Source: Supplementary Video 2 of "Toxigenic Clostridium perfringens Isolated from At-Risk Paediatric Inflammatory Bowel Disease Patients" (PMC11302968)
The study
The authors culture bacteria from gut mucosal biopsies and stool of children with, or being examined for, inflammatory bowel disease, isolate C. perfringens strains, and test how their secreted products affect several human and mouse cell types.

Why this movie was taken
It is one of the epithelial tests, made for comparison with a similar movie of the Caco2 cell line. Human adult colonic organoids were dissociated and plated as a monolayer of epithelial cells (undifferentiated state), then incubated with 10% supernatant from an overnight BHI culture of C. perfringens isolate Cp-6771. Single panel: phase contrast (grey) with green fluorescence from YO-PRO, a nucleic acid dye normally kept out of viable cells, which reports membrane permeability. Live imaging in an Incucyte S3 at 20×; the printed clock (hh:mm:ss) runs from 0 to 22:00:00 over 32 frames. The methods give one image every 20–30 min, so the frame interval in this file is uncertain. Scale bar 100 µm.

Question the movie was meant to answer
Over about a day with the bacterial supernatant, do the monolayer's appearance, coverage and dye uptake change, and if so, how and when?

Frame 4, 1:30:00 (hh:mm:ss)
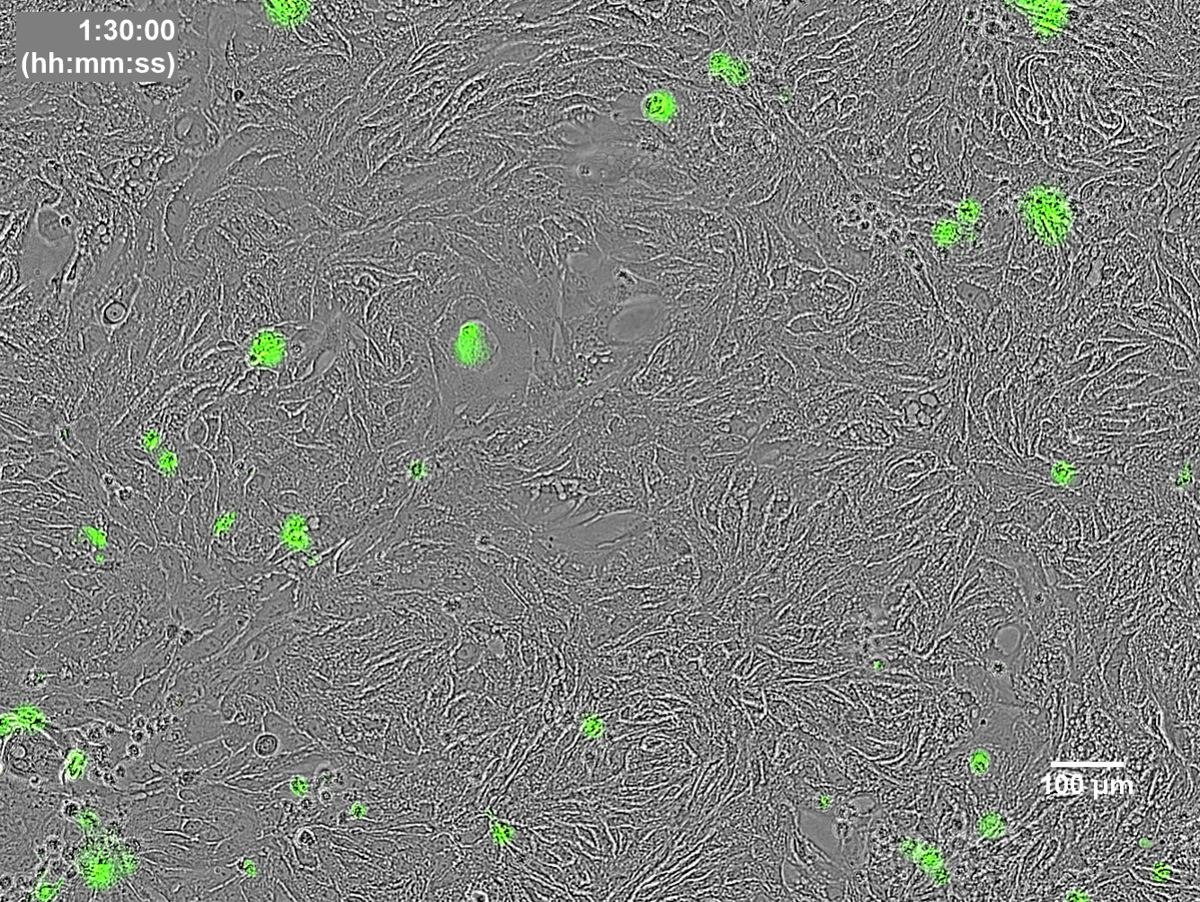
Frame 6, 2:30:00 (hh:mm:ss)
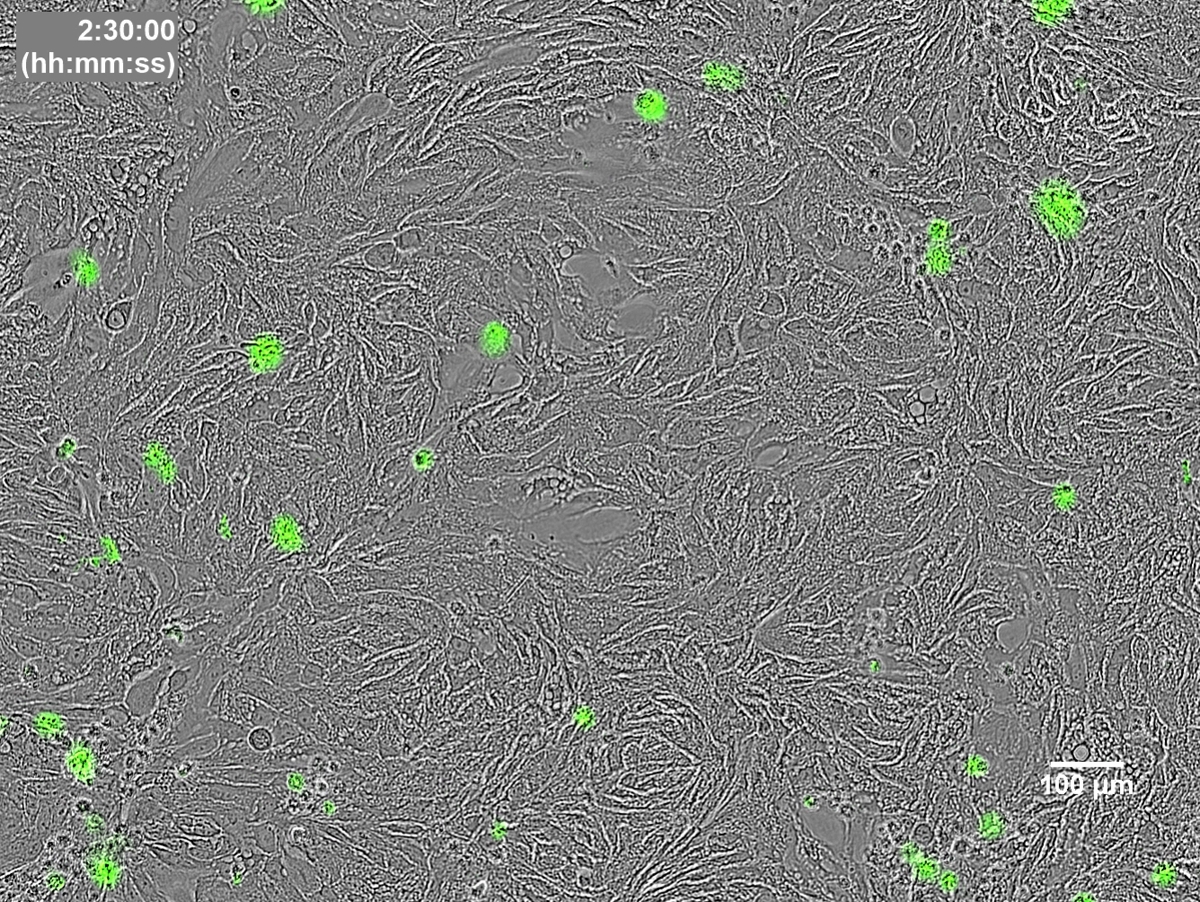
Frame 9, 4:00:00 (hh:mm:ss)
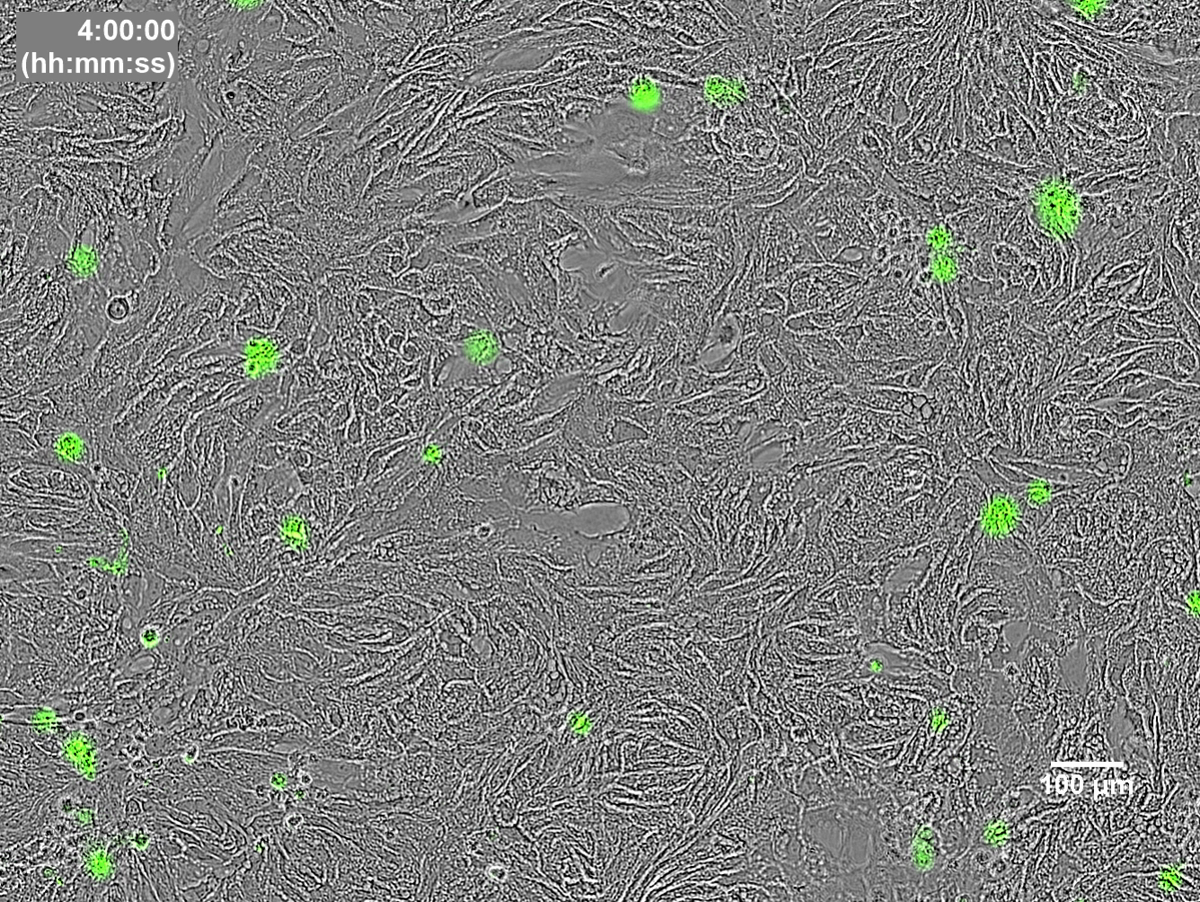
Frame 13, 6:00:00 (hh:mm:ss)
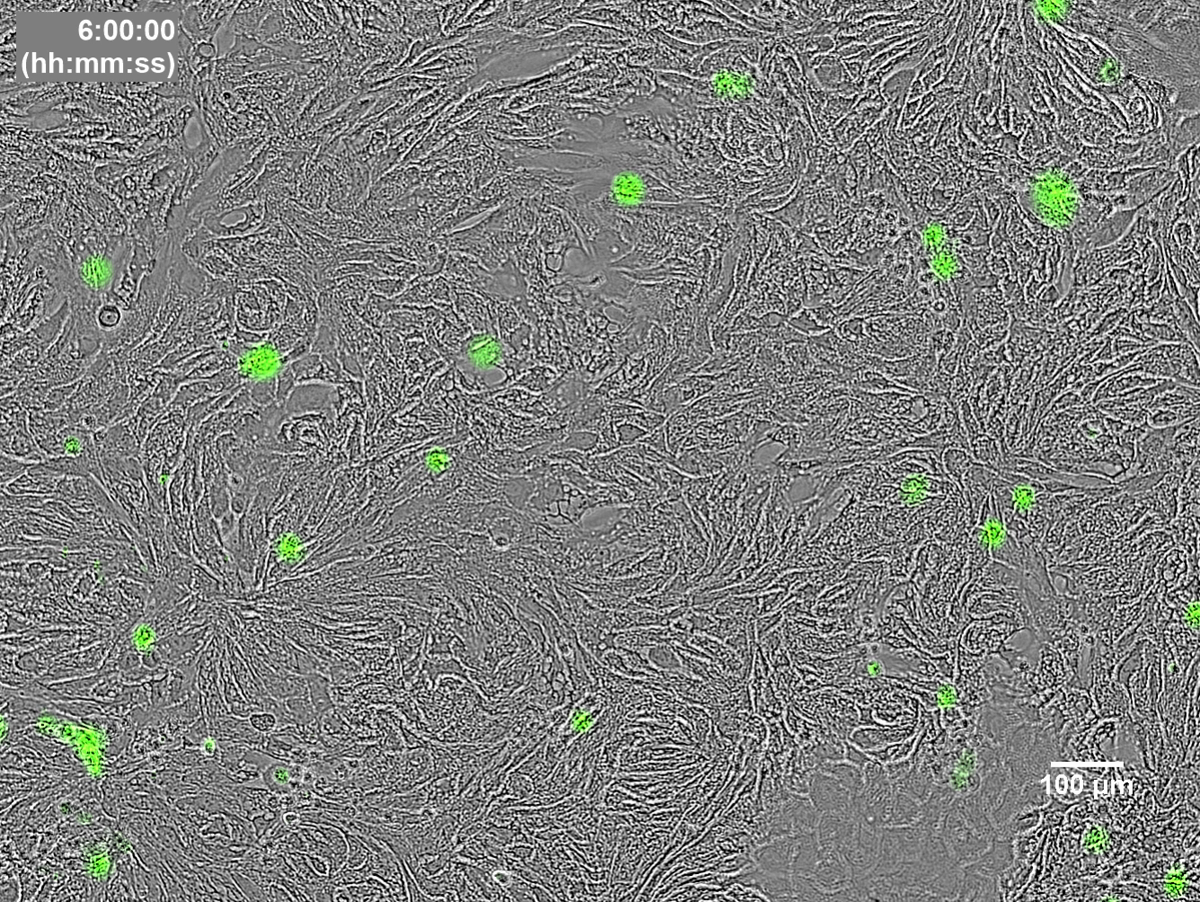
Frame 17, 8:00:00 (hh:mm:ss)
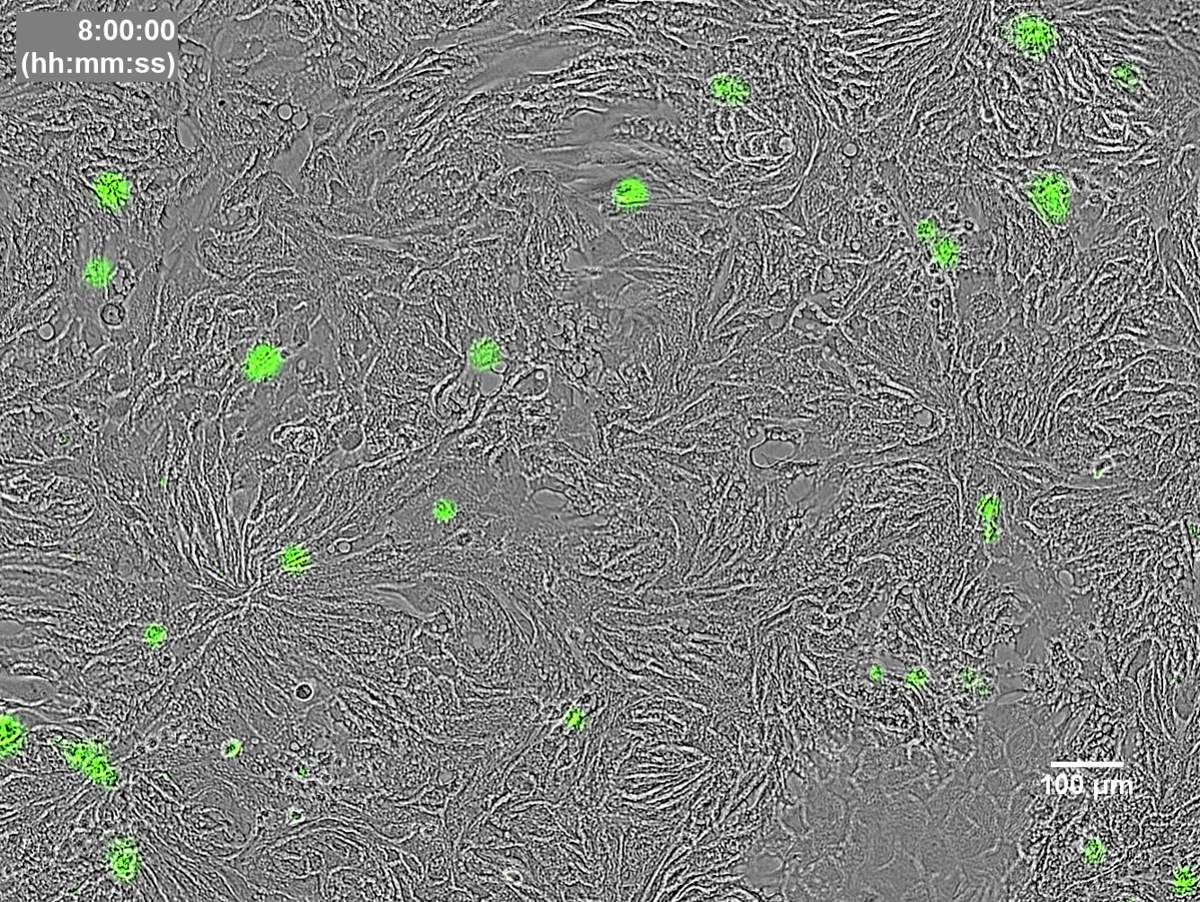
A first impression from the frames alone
A body gains YO-PRO and loses it again in place within about four hours. Seen: a phase-bright, almost dye-free body at about 2.5 h becomes fully labelled by 3.5 h and looks largest and brightest near 4.5 h. It then shrinks through 5.5-6 h and is almost unlabelled by 7-7.5 h, with little displacement. This matters because the summary argues that permeabilised nuclei stay visible for about 20 h, so few deaths could have been missed. Here a labelled body was erased in hours. If common, counting positive nuclei at any one time underestimates cumulative death. The cause is inferred: DNA degradation by bacterial or host nucleases, engulfment by neighbours, or detachment.

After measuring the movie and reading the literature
A dead-cell dye mark fades within hours
In a sheet of human colon cells treated with secretions of a gut bacterium, one rounded body lit up with a dead-cell dye and went dark again almost in place within hours, while ten others followed over the same hours kept their dye, so counting lit cells at one moment can miss a death, but nothing here shows that many were missed.

The needed tests of cause cannot be run: there is no untreated movie, no nuclease inhibitor, no engulfment marker, no z-stack and no raw fluorescence. What follows is one well-measured body and a few likely companions.

A small rounded body at the left of the sheet takes up YO-PRO and loses it almost where it stands. Label is first detectable at 1.5 h, peaks at 4.5 h (90k green units over 960 pixels), is down to 23% by 5.5 h and 3% by 7.5 h, and is gone by frame 18. The core dims from 182 to 8 over frames 11-18. The body already carries dye at 2.5 h, and the overlay saturates near the peak, so its apparent growth is partly bloom.

Of 11 bright bodies that could be followed over frames 10-17, only this one lost its dye; the other 10 keep 79-133%. That excludes bleaching or rescaling, and equally shows that rapid loss was not the usual fate in that window. Eight more could not be followed. Local phase sharpness holds at frames 11-15 and a shrunken phase-visible remnant stays, which argues against detachment. An 8-pixel step at frames 13-14 and a weak halo near the peak leave some room for movement or defocus.

A strict filter finds five such cases including this one, among 116 bright and often broken tracks. One of them has a second stained body touching it, one looks clean, and one was not checked by eye. In Caco2, 40% of 688 sites end below a quarter of their peak, with outlines retained in the crop viewed, but bleaching is not excluded there.

The likeliest reading is ordinary dead-cell breakdown: permeabilisation, staining, then degradation or dispersal of nucleic acid. Death and mechanism are inferred; host nuclease, bacterial nuclease and engulfment are untested. Neighbours in the same medium keeping their dye argues against a uniform soluble nuclease acting alone.

So a snapshot is not strictly a count of cumulative deaths, but how many were missed is unknown, and the paper's ATP data show little loss in these monolayers. Its claim of general resistance stands.

The paper plots the population decline in Supplementary Figures 14C and 13C; the passages read do not discuss label loss. The nearest paper opened, PMC5007472, already reports lysed microbes as non-fluorescent. What remains new is a timed example in a human colonic monolayer: a new, modest case of a known caveat.

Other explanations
1) Engulfment by a neighbour followed by degradation: shrinkage to a small ringed body is compatible; no engulfing edge is resolved and no marker tests it; about 0.25, overlapping with the best explanation as a route to it. 2) Rise out of focus, rolling or detachment: weak halo at f8-11 and a broad disc favour it; a remnant persisting to f17, core and outer rings declining together, and local sharpness at f11-15 go against it; about 0.15. 3) Different bodies exchanging at one site: two unstained bodies arrive from f11 but stay distinct; the 8 px step at f13-14 is the weak link; the smooth profile goes against it; about 0.05. 4) Bleaching or display scaling: 10 of 10 other followable objects keep 0.79-1.33; about 0.02. 5) A viable cell resealing and losing dye: the body is rounded and shrinks to debris, but survival was not tested; about 0.05.

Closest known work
Nearest: PMC5007472 (opened by passages), live imaging of microbes with PI and PO-PRO-1, which states that lysed cells were non-fluorescent through loss of molecule retention, appearing as pale cells in phase contrast. Same: dead, permeable cells can become dark with a nucleic acid dye. Differs: microbes under perfusion. Left as new: only a timed single-body example (about 1.5 to 8 h, peak 4.5 h) in a human colonic organoid-derived monolayer. PMC6796833 (opened by passages): nonprofessional phagocytes engulf Sytox-positive necroptotic cells; a possible removal route, but no fading time course in the passages read. PMC6695441 (opened by passages): normal tissue cells, including an epithelial line, engulf necrotic cells; no dye fading. PMC9959986 (not opened, abstract): nuclease and serum degrade DNA-histone meshes, cell-free. PMC6471305 (opened, a check, no match for DNase) and PMC11677781 (opened, a check, only an unrelated nuclease) gave no support for a secreted C. perfringens DNase.

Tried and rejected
Measurements against the reading: 10 of 11 followable bright objects did not lose label over f10-f17, so rapid loss is not shown to be common; individual bodies last about 20 h, e.g. (490,339), 101k to 50k over 2-22 h, and (86,269), 69k to 51k over 2.5-22 h; the target moves 8 px at f13-14 while the median of other local tracks is +0.6 px. Fixed-frame phase correlation was uninformative. The tracker (218 tracks) breaks often: of 65 bright tracks of at least 4 frames, 22 fall below 25% of peak, 20 vanish while bright, 15 reach the end, 6 are lost midway, 2 leave at an edge. Some of the 22 are edge objects or linking errors, so the Kaplan-Meier curve (0.71 at 3 h, 0.53 at 9 h) is rough and no lifetime is claimed. Of the 5 strict cases, (160,462) has a second stained body touching it, so its sum may mix two objects; (151,632) was viewed; (97,553) appears in a check as a smearing, fragmenting patch; (508,834) was not checked by eye. Body (602,191) fades 111k to 3k but the phase around it goes smooth and out of plane, so it is not counted. Cumulative deaths could not be counted: 116 bright tracks against 14-23 bright objects per frame is inflated by broken tracks and floaters. Searches found no direct match, weak evidence of absence.

